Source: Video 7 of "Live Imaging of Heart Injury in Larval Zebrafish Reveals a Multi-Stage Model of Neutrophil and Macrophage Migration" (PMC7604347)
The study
The authors injure 3-day-old zebrafish larvae, either by laser at the tip of the heart ventricle or by cutting the tail fin, and use live imaging to follow neutrophils and macrophages.

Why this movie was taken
It is part of the work on the caudal hematopoietic tissue (CHT), a store of immune cells in the trunk, and on the neighbouring vein. Epifluorescence movie of the CHT of one living Tg(mpx:GFP;mpeg1:mCherry) larva, 6 hours post injury ("6 hpi" in the frames). Magenta is mpeg1:mCherry, used as a macrophage marker; neutrophils (mpx:GFP) are not visible in the frames supplied. The caption says the larva was heart lasered, but the main text cites this movie for tail transection, so the injury is unsure. One panel; a white arrow marks a cell in the first frame. The printed clock reads 0.00 s in the first frame and 9.95 s in the last; whether it runs unbroken between them was not checked. No scale given; the vein is not labelled in these frames.

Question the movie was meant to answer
How, if at all, do macrophages in and around the CHT move after injury?

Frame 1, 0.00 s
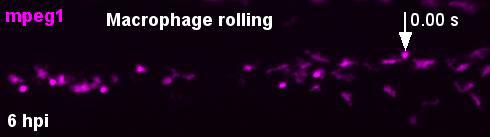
The caudal hematopoietic tissue (CHT) is a blood-forming niche in the ventral tail, where stem and progenitor cells, neutrophils and macrophages lodge among stroma and a venous plexus. From other work, its macrophages patrol by crawling, typically micrometres per minute, while blood in the adjoining caudal vein returns toward the heart far faster. A leukocyte leaving the niche could crawl through tissue, or enter the vein and be carried, slowed by brief adhesive contacts with endothelium: rolling. The movie asks which of these macrophages do after injury. Its ten-second clock suits vessel-speed movement, since crawling would barely register.

At 6 hpi the niche is well stocked: mpeg1:mCherry-positive macrophages line a band along the tail, with a few scattered outside it. Many are elongated or irregular, as expected of cells spread within tissue; others are compact and round, which could mean weakly attached, intravascular or simply seen end-on. The arrowed macrophage is small and round, at the band's edge between two elongated neighbours, probably beside or inside the vein, although no vessel wall is visible. "Rolling" is still the authors' label, because one frame shows no movement. Nor can it show that injury, whichever type was made, mobilised this cell.

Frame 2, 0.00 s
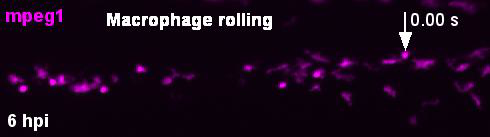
The macrophages show no change here, and none should be read into it: the printed clock still says 0.00 s, so this is probably the opening image held while the arrow points out the cell. The arrowed macrophage remains round between its two elongated neighbours, and every other mpeg1:mCherry-positive cell keeps its place and outline. Because no biological time seems to have passed, this stillness is not evidence that the arrowed cell is firmly stuck to endothelium, nor that the surrounding macrophages are resident and sessile.

The test comes once the clock runs. A macrophage rolling in the vein should shift along the vessel within seconds, perhaps in stops and starts as adhesive bonds form and break, while tissue macrophages should hardly move. If all the cells shifted together, the larva itself would be moving.

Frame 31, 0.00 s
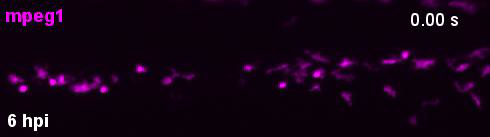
The macrophages have still not moved: the clock remains at 0.00 s, and only the title and arrow have gone, so this is the same biological instant and says nothing yet about how firmly any cell is held. With the arrow removed, the candidate roller is still a compact, bright mpeg1:mCherry-positive cell close to the end of an elongated macrophage. Whether the two touch, or merely overlap in depth with a vessel wall between them, cannot be resolved in epifluorescence.

This is therefore the starting arrangement against which to judge movement. The spread macrophages around the round cell are useful internal references: if it alone changes position relative to them, it is probably being carried or pushed by flow.

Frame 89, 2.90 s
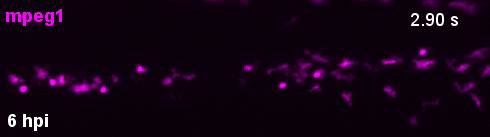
The arrowed macrophage is now travelling along the edge of the CHT, probably pushed by venous blood while adhesive contacts with endothelium hold it back. In 2.9 s it leaves the end of one elongated neighbour and comes alongside the next, covering about two of its own diameters, while the other mpeg1:mCherry-positive cells keep their places, so the larva itself has not shifted. If the cell is roughly 10 µm across, that is about 8 µm per second, far too fast for crawling yet about a hundred times slower than peak flow in the caudal vein at this age, about 0.9 mm per second in other work (PMC9251365).

It keeps one direction, moving somewhat faster midway and slower at the end. Its speed also rises and falls about 2.4 times a second, a rhythm its stationary neighbours lack. Larval hearts beat at a similar rate, about 3 per second at 3 days (PMC9251365), so the heartbeat is probably nudging the cell forward in the vein, although the heart itself is not seen. The cell stays round, without a visible protrusion or trailing tether. This fits rolling, but rotation and the vessel wall are unseen; slow drift near the wall remains possible.

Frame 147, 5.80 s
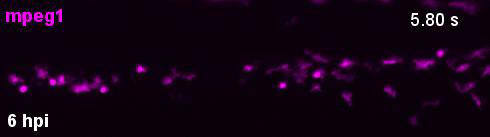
The same macrophage keeps travelling along the edge of the CHT but loses speed, probably because its grip on the vein wall tightens or the flow pushing it weakens. It passes the elongated neighbour and enters the gap beyond, covering a little over two of its diameters, about the same average pace as before. Most of that comes early: it is fastest in the first second, then slower, and barely advances in the last half-second.

Adhesive bonds accumulating faster than they break would give such slowing. So would a wider or bending vessel. The decline outlasts several heartbeats at typical larval rates, so a single pulse is an unlikely cause, and the beat-like rhythm of the first seconds is no longer distinct.

The cell stays round, and its neighbour is not visibly displaced or deformed, so they may be separated by depth or endothelium. The other macrophages remain in place. Without known tail orientation, movement toward the heart or a wound cannot be claimed.

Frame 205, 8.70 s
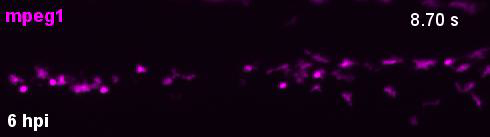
The macrophage dashes ahead, is held for over a second, then reverses, so steady rolling along one straight, one-way vein no longer explains its path. It creeps about half a diameter, then covers about two diameters in a third of a second, peaking at roughly 12 diameters per second, as if its bonds failed and it briefly rode the flow. It stops at the tip of an obliquely lying elongated macrophage and stays there from about 6.9 to 8.0 s, drifting only slightly. It then leaves abruptly, travelling back about two diameters on a parallel track roughly one diameter closer to the CHT band and slowing in the gap between elongated macrophages. Those neighbours stay put, so the larva did not move.

The return starts far too fast for crawling, so fluid is probably still carrying the cell. The halt was probably an adhesive catch or a snag at a bend, and the new course another channel of the venous plexus or recirculation at a junction; local flow reversal is also possible. The cell becomes longer and thinner during the dash and stays so while held, so this is not just motion blur; flattening or a turned oblong cell could explain it.

The earlier slowing was therefore temporary. The turn gives no sign of directed travel toward the injury.

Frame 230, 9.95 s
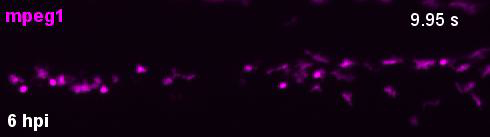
The macrophage keeps travelling on its return course but much more slowly, probably because its contacts with endothelium are holding it back again or because it has entered weaker flow. Over 1.25 s it creeps a little more than half its own diameter toward the elongated neighbour it passed earlier, narrowing the gap without visibly touching, and makes no clear stop. If it is about 10 µm across, that is around 5 µm per second, still well beyond crawling.

The reversed movement now spans several heartbeats at typical larval rates, so a brief backflow within one pulse is unlikely; a second venous channel or sustained recirculation fits better. Slow, steady progress suits rolling, but adhesion and rotation remain unseen.

The other macrophages stay in place throughout, as expected of tissue-resident cells over seconds. So far the movie shows one macrophage moving at vessel-like speed, but without an uninjured comparison it cannot show that injury mobilised it.

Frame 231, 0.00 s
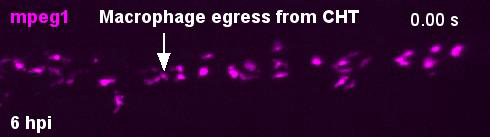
The movie now moves to a second possible behaviour, a macrophage leaving the niche, titled "egress from CHT". The clock restarts at 0.00 s and none of the previous macrophage arrangement is recognisable, so this is a new sequence, from another region, time or larva, and the cells did not rearrange.

The arrowed macrophage is small and dimmer than the round cells nearby, lying within the mpeg1:mCherry-positive band at the end of an elongated macrophage. It could be partly out of focus, weakly expressing the reporter, or a process of that neighbour.

To leave by blood, a macrophage must release its hold on stroma, squeeze between or through endothelial cells, then detach into flow. Crossing usually takes minutes, so a seconds-long clip would probably catch only the final release. A sudden departure alone would not distinguish egress from release of a cell already inside the vein.

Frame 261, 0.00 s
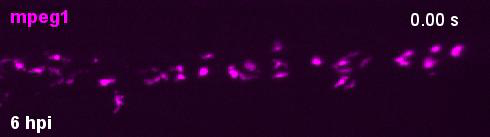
The macrophages have not moved: the clock still reads 0.00 s and only the title and arrow have gone, so no biological time has passed and the stillness says nothing about how firmly the niche holds any cell. With the arrow removed, the candidate remains a small, dim mpeg1:mCherry-positive spot against the end of an elongated macrophage, with a brighter pair of cells just beyond it. Whether it is a separate cell or that neighbour's tip is still unresolved.

Once the clock runs, departure of the spot with the neighbour's outline intact would show that it is a separate cell. Gradual stretching before a sudden release would suggest that it was still attached, whereas an immediate slide would suggest that it was already in the vein. If it merely fades, it may have moved out of focus, which alone would not demonstrate egress.

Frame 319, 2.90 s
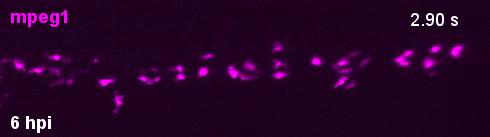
The arrowed macrophage lets go and slides along its elongated neighbour, probably already exposed to flow in or beside a vein. It barely moves for about the first second, staying compact without a visible stretch, then covers roughly two and a half of its diameters in the next two seconds, with uneven speed. It emerges from the neighbour's far end. The neighbour's curved body remains behind it, so the spot was a separate cell, not that macrophage's tip.

If the cell is about 10 µm across, it moves at around 10 µm per second, too fast for crawling. A brief adhesive hold followed by bond failure would explain the pause and release, although weak or variable flow could too. Its path dips and rises with the neighbour, which probably lies along the vessel wall; the brightening as they overlap fits two superimposed cells, or a change in focus.

The other macrophages stay put. The moving cell is still within the CHT band and no endothelial crossing is visible, so egress is not yet shown.

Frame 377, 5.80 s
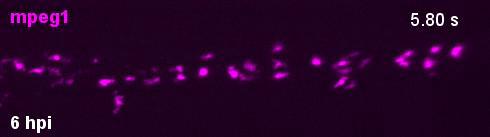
The macrophage turns over as it clears its elongated neighbour, then brakes to a slow creep, probably because it catches on endothelium again or enters a slack part of the venous plexus. It covers about one and a third of its diameters in the first second, most of that in the first half, then only about a quarter of a diameter over the remaining two seconds. It slows in the gap before the next macrophage, without visibly touching it.

During that first second its slightly oblong outline swings steadily from tilted, through upright, to lying along its path: some 140° while it travels about one diameter. A round cell rolling without slipping would turn about as much, so this looks like rolling or tumbling along a wall, though a changing shape could mimic rotation in a flat view. Once slow, it stays longer and thinner along its path, perhaps flattened against the wall by shear.

Braking that spans several heartbeats argues against a pause within one pulse. Release followed by near-arrest resembles intermittent adhesion more than free departure, so egress is still not shown. The surrounding macrophages remain in place.

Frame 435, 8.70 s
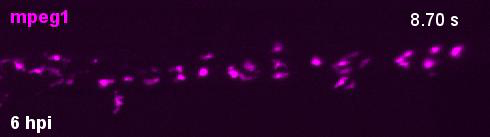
The macrophage is still held back strongly but keeps slipping, most likely on adhesive contacts that break and reform under flow. Over 2.9 s it shifts about a quarter of its own diameter, steadily and in its original direction, within the gap between its elongated neighbours, which barely move. If it is about 10 µm across, that is roughly 1 µm per second, several times faster than macrophages usually crawl. With the braking seen earlier, the near-arrest now lasts nearly 5 s, or many heartbeats at typical larval rates.

Slow slippage explains this better than slack flow, because a loose cell should drift or jiggle with the pulse, and no beat-like rhythm is detectable in its motion. A cell squeezing along a narrow channel could creep in the same way. The cell keeps its flattened outline, with no visible protrusion, so it shows no sign of crawling or of squeezing through endothelium.

The surrounding macrophages keep their places. So far this clip shows release, a short slide and near-arrest within the CHT band, which is not yet egress.

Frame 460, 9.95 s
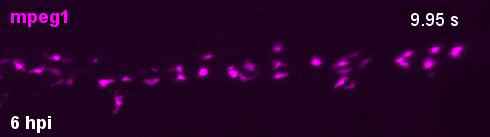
The macrophage stays nearly arrested in the gap between its elongated neighbours, probably still held by endothelium and slipping slowly under flow. Over 1.25 s it shifts about a fifth of its diameter onward in its original direction, most of that in the last half-second, as its trailing side draws in and its outline shortens slightly. If the cell is about 10 µm across, that averages between 1 and 2 µm per second, still faster than usual crawling, so slippage of adhesive bonds, perhaps with some at the rear letting go, fits better. The near-arrest now lasts about 6 s, though wedging in a narrow channel remains possible.

By the end of this clock run, the macrophage has changed place within the CHT band but has not left it, so "egress" is not demonstrated here. It could be an early step of departure, or a cell already in the vein moving in stops and starts, much like the first clip's macrophage. The two clips show single macrophages moving at vessel-like speeds past stationary neighbours; without uninjured larvae, neither ties this to injury.

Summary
The CHT lodges macrophages beside a venous plexus, where a cell loosely held by endothelium can be pushed by blood. In two separate ten-second clips at 6 hpi, most mpeg1:mCherry-positive macrophages keep their places, as expected of cells spread in tissue, while one arrowed macrophage moves in each.

In the first clip ("rolling"), a round macrophage travels along the band's edge past its elongated neighbour. Over the first 3 s its speed pulses about 2.4 times a second, close to larval heart rates. It slows by 5.80 s, dashes on at about 6.7 s, is held from about 6.9 to 8.0 s, then reverses and is still returning slowly at 9.95 s. In the second clip, a macrophage barely moves for about 1 s, slides past its neighbour by 2.90 s, turns over as it clears it, brakes by about 4 s and then only creeps to 9.95 s, still within the band.

If the cells are about 10 µm across, they reach several micrometres per second or more, too fast for crawling, yet far below peak caudal-vein flow of about 0.9 mm per second (PMC9251365). Flow against intermittent adhesion probably explains this, although vessel wall, blood and adhesive bonds are unseen.

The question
Partly answered. After injury, at least one macrophage per clip moves along the CHT in stops and starts at vessel-like speed while its neighbours stay put. The first clip at 0.00, 2.90 and 9.95 s shows displacement consistent with rolling, and the 8.70 s interval shows the hold and reversal. The second clip shows release, apparent rotation between 3.1 and 3.9 s, and near-arrest, but no endothelial crossing or departure, so egress is not demonstrated. In the companion neutrophil movie, by contrast, the cell labelled as leaving joins a one-way track shared by rolling and circulating neutrophils. The rolling ones there cover roughly one to three diameters per second, comparable to these macrophages; a free one reaches about 30.

Ten seconds is too short to judge crawling. This movie has no uninjured larva and its injury type is uncertain, so it cannot show that injury caused or directed either movement. The paper's hours-long whole-larva movie labels macrophages as patrolling in an uninjured larva, so macrophage movement alone is not evidence of injury.

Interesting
The first macrophage reverses after a hold of about a second and returns on a track about one diameter nearer the band. It may have entered another venous channel or recirculating flow. In other work, venous flow at 3 days is mostly confined to the ventral vein while central plexus channels shrink or close (PMC10706262), which would leave slow side branches. The reversal is clear, its cause uncertain. Imaging labelled endothelium and red cells at high speed would map the channels and flow.

The second macrophage swings through some 140° while moving about one diameter, about as much as a round cell rolling without slipping, then lies flatter during roughly 6 s of near-arrest. This is the movie's best hint of true rolling, although a shape change could mimic it. Confidence is moderate. Fast light-sheet imaging of membrane and endothelium could separate these; blocking integrins, or briefly slowing the heart, would test adhesion against flow.

Stationary macrophages lie close to both slowing points: the first cell halts at the tip of one, and the second brakes in the gap between two. Those neighbours may line the vessel and mark sticky endothelium; in other work, CHT macrophages contact newly lodged blood stem cells, and a role in their homing has been reported (PMC9524573). In so crowded a band two cells could coincide by chance, so confidence is low. Mapping many stops against randomised positions, then depleting resident macrophages and supplying labelled donor macrophages, would test it.

